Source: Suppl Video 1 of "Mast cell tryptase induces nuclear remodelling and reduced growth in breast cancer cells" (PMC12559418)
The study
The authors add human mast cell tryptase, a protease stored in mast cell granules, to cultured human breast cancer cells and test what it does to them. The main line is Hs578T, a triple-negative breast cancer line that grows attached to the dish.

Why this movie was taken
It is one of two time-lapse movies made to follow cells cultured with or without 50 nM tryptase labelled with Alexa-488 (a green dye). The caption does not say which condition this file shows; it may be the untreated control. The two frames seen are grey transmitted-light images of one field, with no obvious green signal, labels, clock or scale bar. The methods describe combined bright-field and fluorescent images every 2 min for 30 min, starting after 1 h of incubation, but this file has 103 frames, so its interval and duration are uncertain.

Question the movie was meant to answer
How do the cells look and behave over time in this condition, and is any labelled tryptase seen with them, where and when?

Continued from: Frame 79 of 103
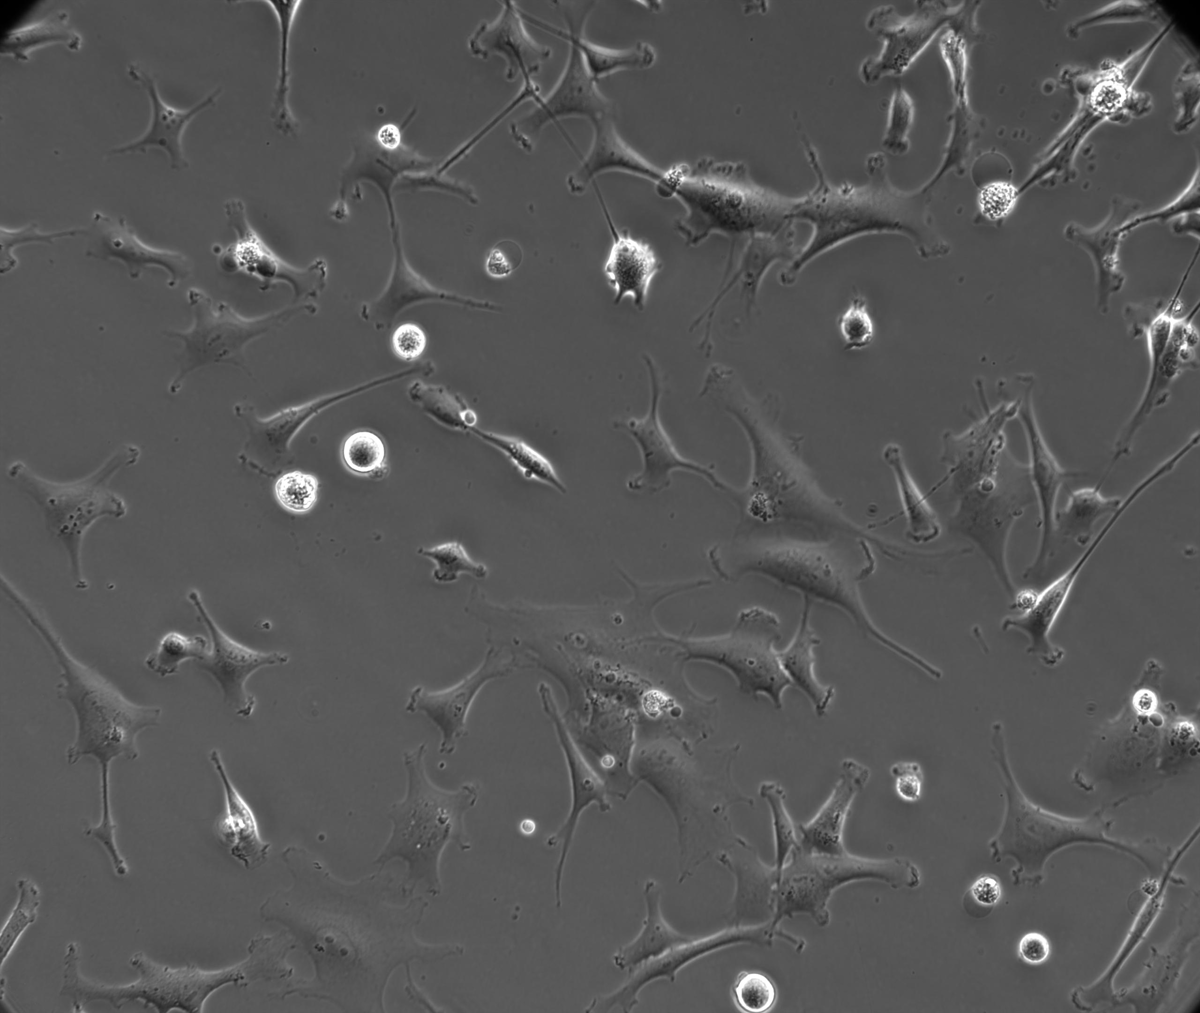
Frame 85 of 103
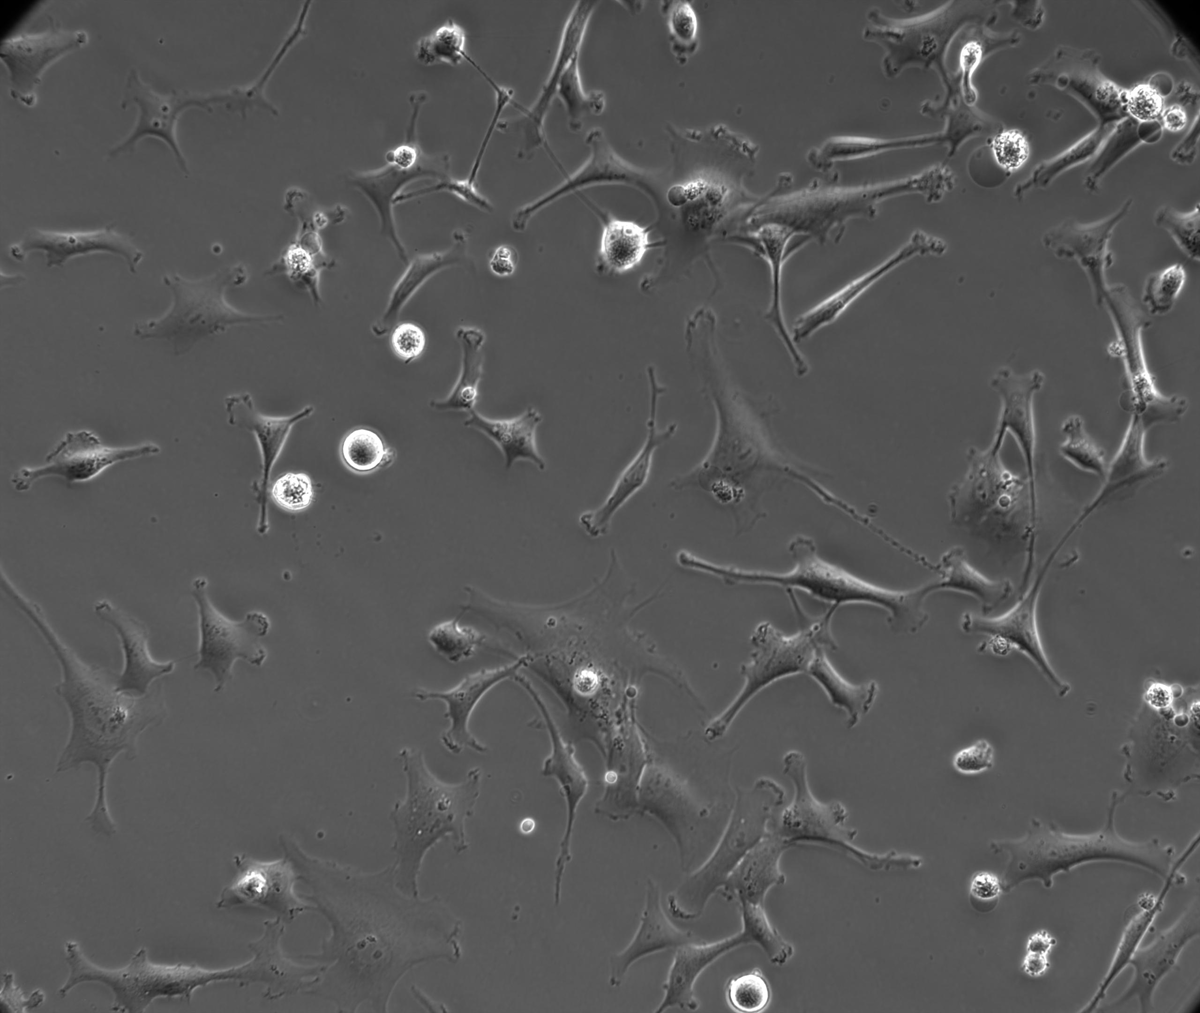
The living cells keep crawling and reversing their contractions, while dead ones are displaced passively, and one round cell now appears to cleave. The smooth sphere at lower right, round since frame 76, becomes two rough bright lobes of similar size at frame 84 and a tight pair at frame 85. Constriction between lobes with blebs at their outer ends fits cytokinesis, though apoptotic fragmentation can look alike and only respreading would settle it.

The small cell right of centre that alternated between shapes respreads into a long spindle by frame 84 without dividing, so its rounding was reversible adhesion loss. A flat cell right of centre, a different cell from the vesicle-filled one at the start but also bearing a vesicle cluster, draws out its tail toward a small cell that crawls along it; by frame 85 the tail is thin and beaded, as membrane tethers do when their tension or cytoskeletal support fails. A spiky upper-centre cell becomes a sphere on retraction fibres, possibly entering mitosis.

The ballooned cell loses the cluster's arm by frame 83 and its balloon swings around, so it is loosely held. The rough body on the upper-right cluster now carries blisters, strengthening the death reading. The two long-round cells remain uncleaved, and no labelled tryptase is evident.

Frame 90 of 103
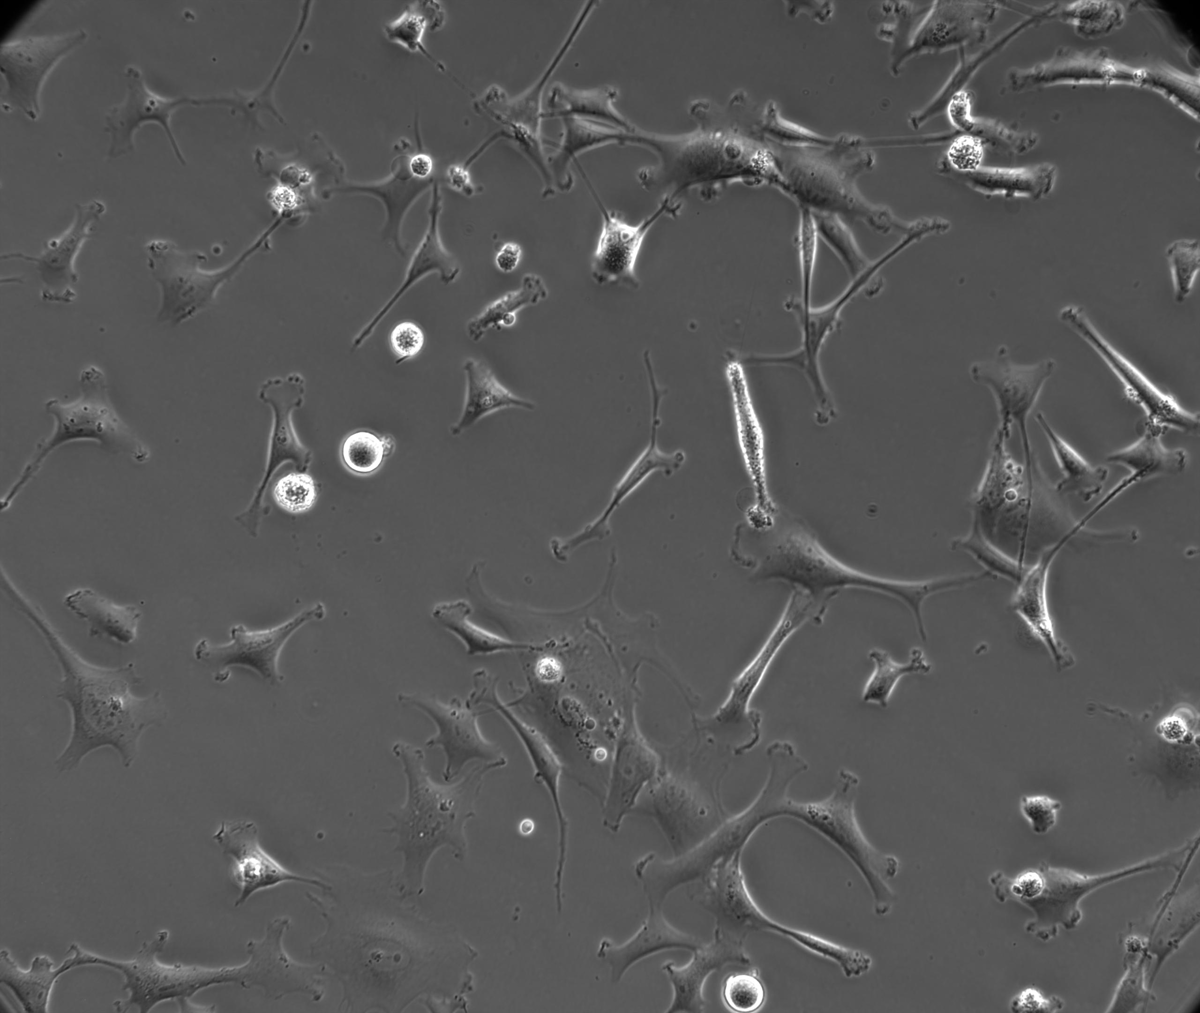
The vesicle-bearing flat cell right of centre is undergoing a deep contraction that may be the start of death. Its beaded tail is free at frame 86 and resorbed by frame 87; the broad body then narrows to a crescent at frame 88 and a thin rod at frame 89. By frame 90 the rod is bright and densely studded, with the vesicles at its lower end. Myosin contraction after adhesion loss could produce the narrowing, and the studded surface suggests blebbing, but only failure to respread would support apoptosis.

The upper-centre sphere I thought might be entering mitosis becomes angular from frame 87 and pulls out between its anchors, with no cleavage seen, so it was probably a reversible contraction. The bilobed lower-right body instead compacts at frame 87 and puts out a process at frame 88, then begins to flatten at the field edge by frame 90, which favours division over fragmentation.

Near the ballooned cell, a small motile cell crawls up from below, and from frame 89 the pale balloon cannot be made out. The arriving cell may hide or displace it, so this is not evidence of rupture. At lower right, a crawling cell now carries the rough, formerly blistered body. The two long-round cells are unchanged, and no labelled tryptase is evident.

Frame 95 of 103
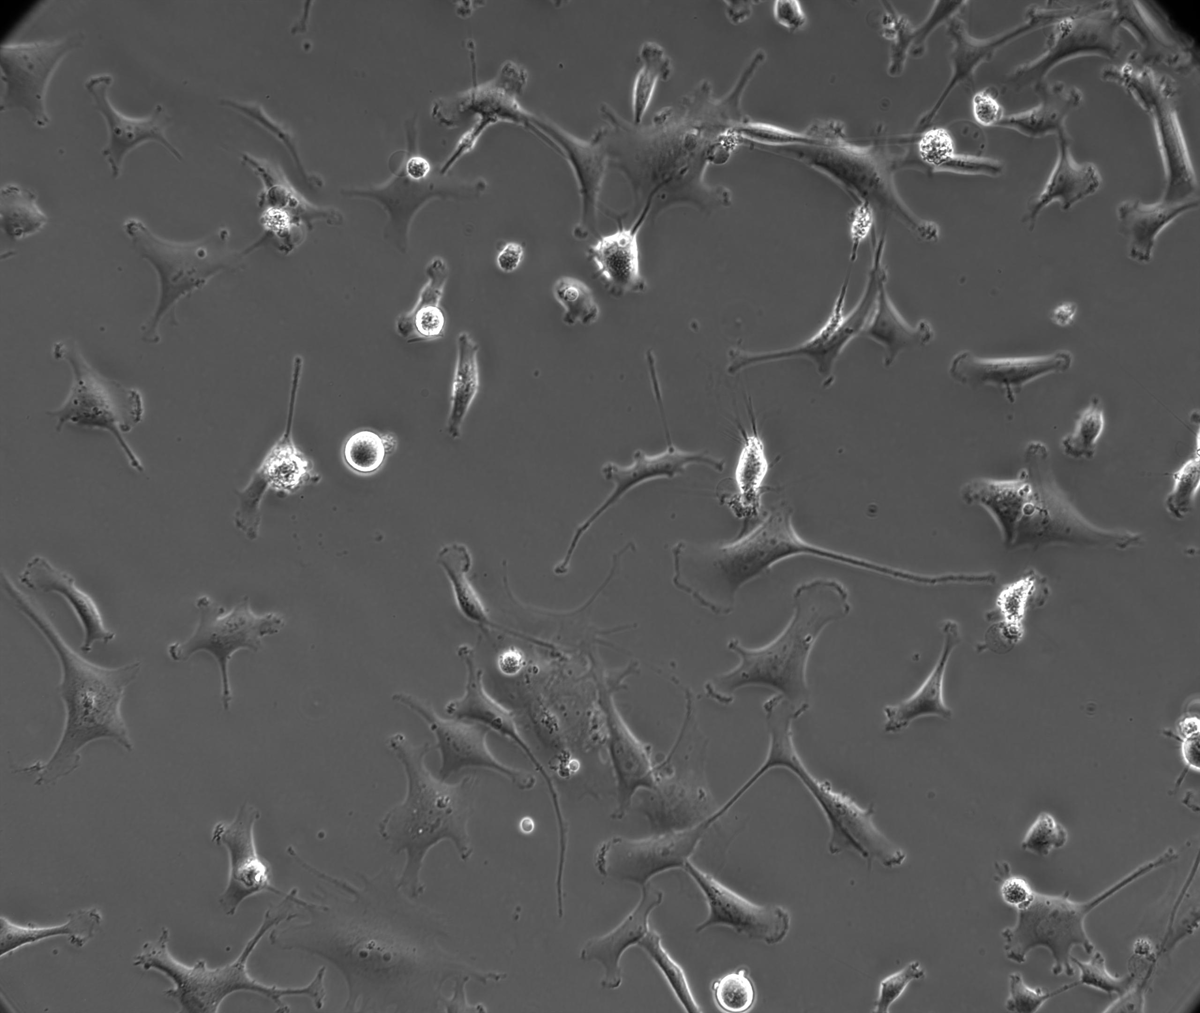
Loss of adhesion under tension dominates much of this interval, but division also continues. At lower right, the cell that became bilobed flattens into two spread daughters at frame 93, joined by a thin bridge still present at frame 95. Its rounding was therefore mitotic, and its blebbing went with a successful cleavage rather than death.

Two strongly contracted cells fail to recover. The vesicle-bearing cell shortens from a rod to a compact, bright body by frame 92 and is still compact at frame 95, its tip held by a fan of retraction fibres and its lower end blebbed; staying contracted strengthens the apoptosis reading, though no marker confirms it. Next to the flat cell on the right, another cell collapses at frame 92 and becomes rough and lobed.

Living cells also pull apart. The fan-shaped cell breaks its stalk to the flat cell by frame 93 and becomes a free spindle. A long spindle at the right edge recoils at frame 94, leaving its tip as a small, bright fragment.

The sphere that collapsed by frame 57 is now irregular and overlapped by a crawling spindle, possibly being carried or engulfed. The smaller long-round cell is met by another spindle at frame 95; its larger companion stays round. No labelled tryptase is evident.

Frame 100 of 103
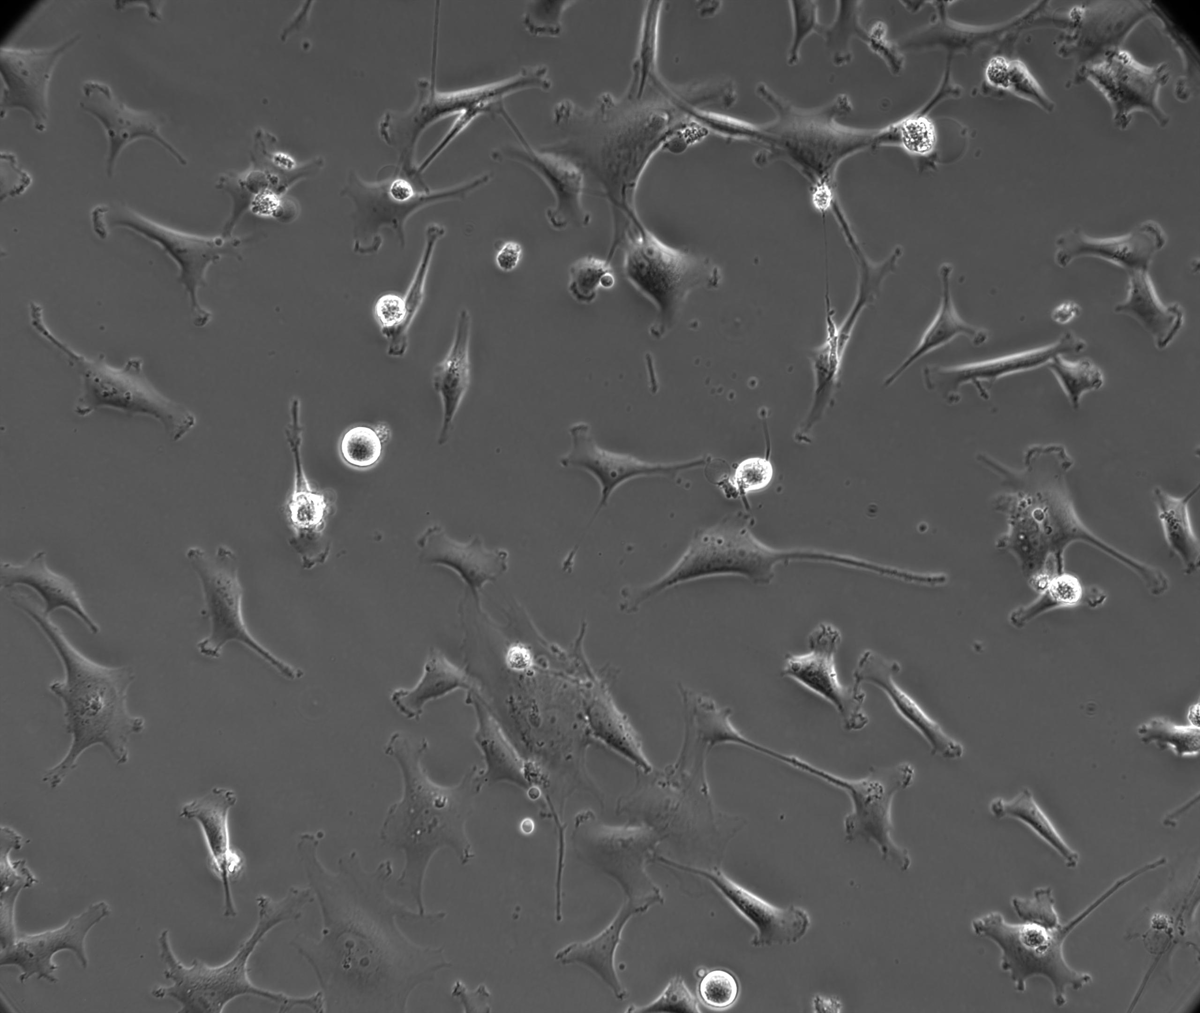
The contracted cells are now taking different paths, showing again that rounding alone does not mean death. The bright cell hanging below the large flat cell in the upper centre darkens and flattens from frame 96, and by frame 100 has a broad body with new protrusions, so its adhesion machinery recovered. The vesicle-bearing cell instead rounds into a near-sphere with its vesicles bunched at one side. Its failure to respread still favours death, unproven.

The two lower-right daughters are no longer joined at frame 96 and crawl apart, so late division also yields motile cells. A branched cell in the centre loses its long rear strand at frame 96, leaving a short piece fixed to the dish: the tail probably broke before its adhesion released.

Two round bodies at left-centre now move with spindle cells. The sphere that collapsed by frame 57 shifts with the spindle overlapping it, and the smaller long-round cell, still for most of the movie, shifts with another, while the larger long-round cell stays put. Both are probably being carried, stuck on or engulfed.

The ballooned cell by the upper-right cluster again shows its faint balloon, so its membrane has not collapsed. I see no new cleavage, and no labelled tryptase is evident.

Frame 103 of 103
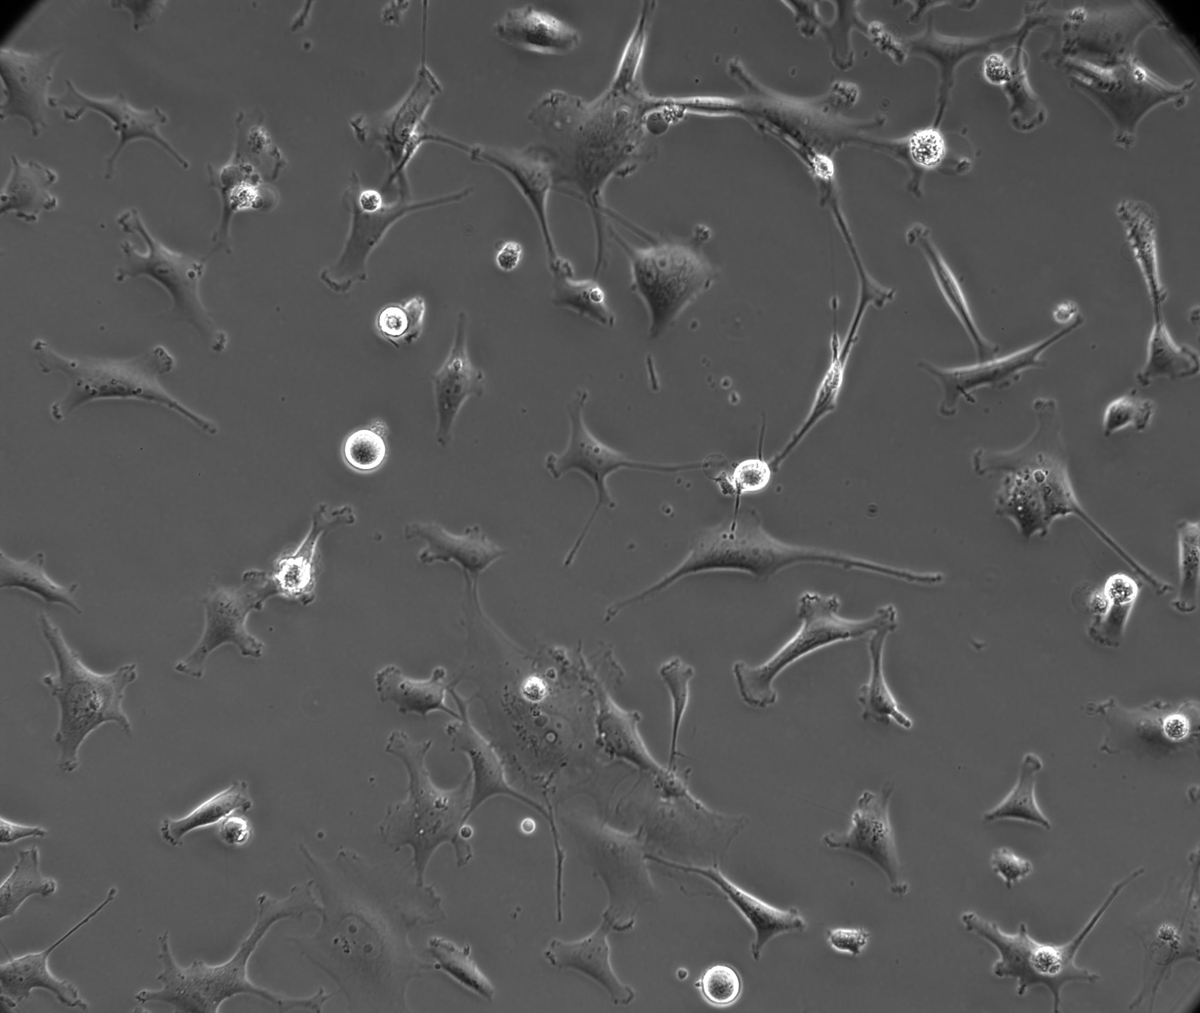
The cells end the movie as they began, crawling and contracting against adhesions that sometimes fail. At lower centre, the long stalk joining two cells parts between frames 101 and 102. Both ends shorten, and by frame 103 the right-hand cell has resorbed its tail, the recoil expected when myosin tension outlasts a rupture. The upper-centre cell that respread stays broad, supporting recovery, while the vesicle-bearing cell stays compact, so death remains likely but unproven.

Round bodies are still being carried: at right, a small cell takes its bright body away from the flat cell, and at left-centre a spindle contracts by frame 103 into a crescent against the smaller long-round cell. Attachment and engulfment remain indistinguishable. The larger long-round cell never cleaved.

Over the whole movie, motile cells divide while a scattered minority appear to die. This movie carries no colour signal at all, whereas its companion shows green signal building up on the cells, so this is most likely the untreated control. The rounding, divisions and deaths seen here are then probably baseline behaviour of the culture, not a response to tryptase.

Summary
These human breast cancer cells, probably Hs578T, crawl singly: lamellipodia extend, adhesions anchor them, and myosin contraction, inferred here from recoil, pulls in the rear. When rear adhesions outlast traction, cells draw out long tails and tethers, which release or break (frames 27, 45, 93, 96, 101–102). The same balance lets cells round up and respread without dividing, as one upper-centre cell does between frames 95 and 100.

Other round cells are mitotic. Cleavages appear at frames 3, 7, 24, 33, 38, 45, 49 and 53, with probable ones at frames 10, 30 and 60, and a late one at lower right at frame 84, whose daughters spread at frame 93 and separate by frame 96. Most cells whose rounding can be timed cleave after about three to six round frames (the late one takes about eight), and several pairs of daughters visibly flatten and crawl again.

A scattered minority appear to die: a lower-right cell blebs at frame 43 and then compacts, pale balloons form by frame 71, and a vesicle-bearing cell right of centre collapses from frame 88 without respreading. No death marker confirms these. The field remains well populated and motile at frame 103.

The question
The movie answers this largely. Most cells stay attached, polarised and motile throughout (frames 1, 32, 60, 85, 103), divisions continue to at least frame 84, and a few cells probably die. There is no general detachment or mass death.

No labelled tryptase is seen: the images are purely grey from first frame to last. In the companion movie, green signal is confined to the cells and spreads from about 6% to 25% of their area over its 103 frames, so that movie is the labelled-tryptase condition and this one is most likely the untreated control. Here, then, are baseline motility, division and death. The companion starts with roughly 70 round cells, most of which are lost or spread later, against about a dozen here; it is one different field shown with different contrast, so this difference cannot be assigned to tryptase. If mitosis lasts about 50 min, as in HeLa cells (PMC3180452), frames are around 10 min apart and the movie covers many hours, so this is probably not the 30-minute series.

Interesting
1. Living cells carry bright, round bodies (frames 62–103 at lower left, 71–88 at centre-left, 91–103 at left-centre, where two are picked up). This could be sticking, clearance of dead cells or cell-in-cell engulfment. I am confident that they move together, but not that bodies are internalised. Confocal imaging with membrane, lysosome and phosphatidylserine markers would distinguish these.

2. The larger long-round cell at left-centre stays round and undivided from frame 11 to frame 103, while most dividing cells cleave within about six frames of rounding. It could be arrested in mitosis, unable to adhere, or dead. I am confident that it does not cleave, but unsure why. A DNA dye, phospho-histone H3 and a viability dye would test this.

3. About a dozen clear or probable divisions fall by frame 60 and only one clear division after it. Crowding, nutrient depletion or light damage could slow the cycle, or it could be chance, since cells enter and leave one field and late cleavages may be missed. My confidence is low. FUCCI reporters, several fields, reduced light and fresh medium would test it.

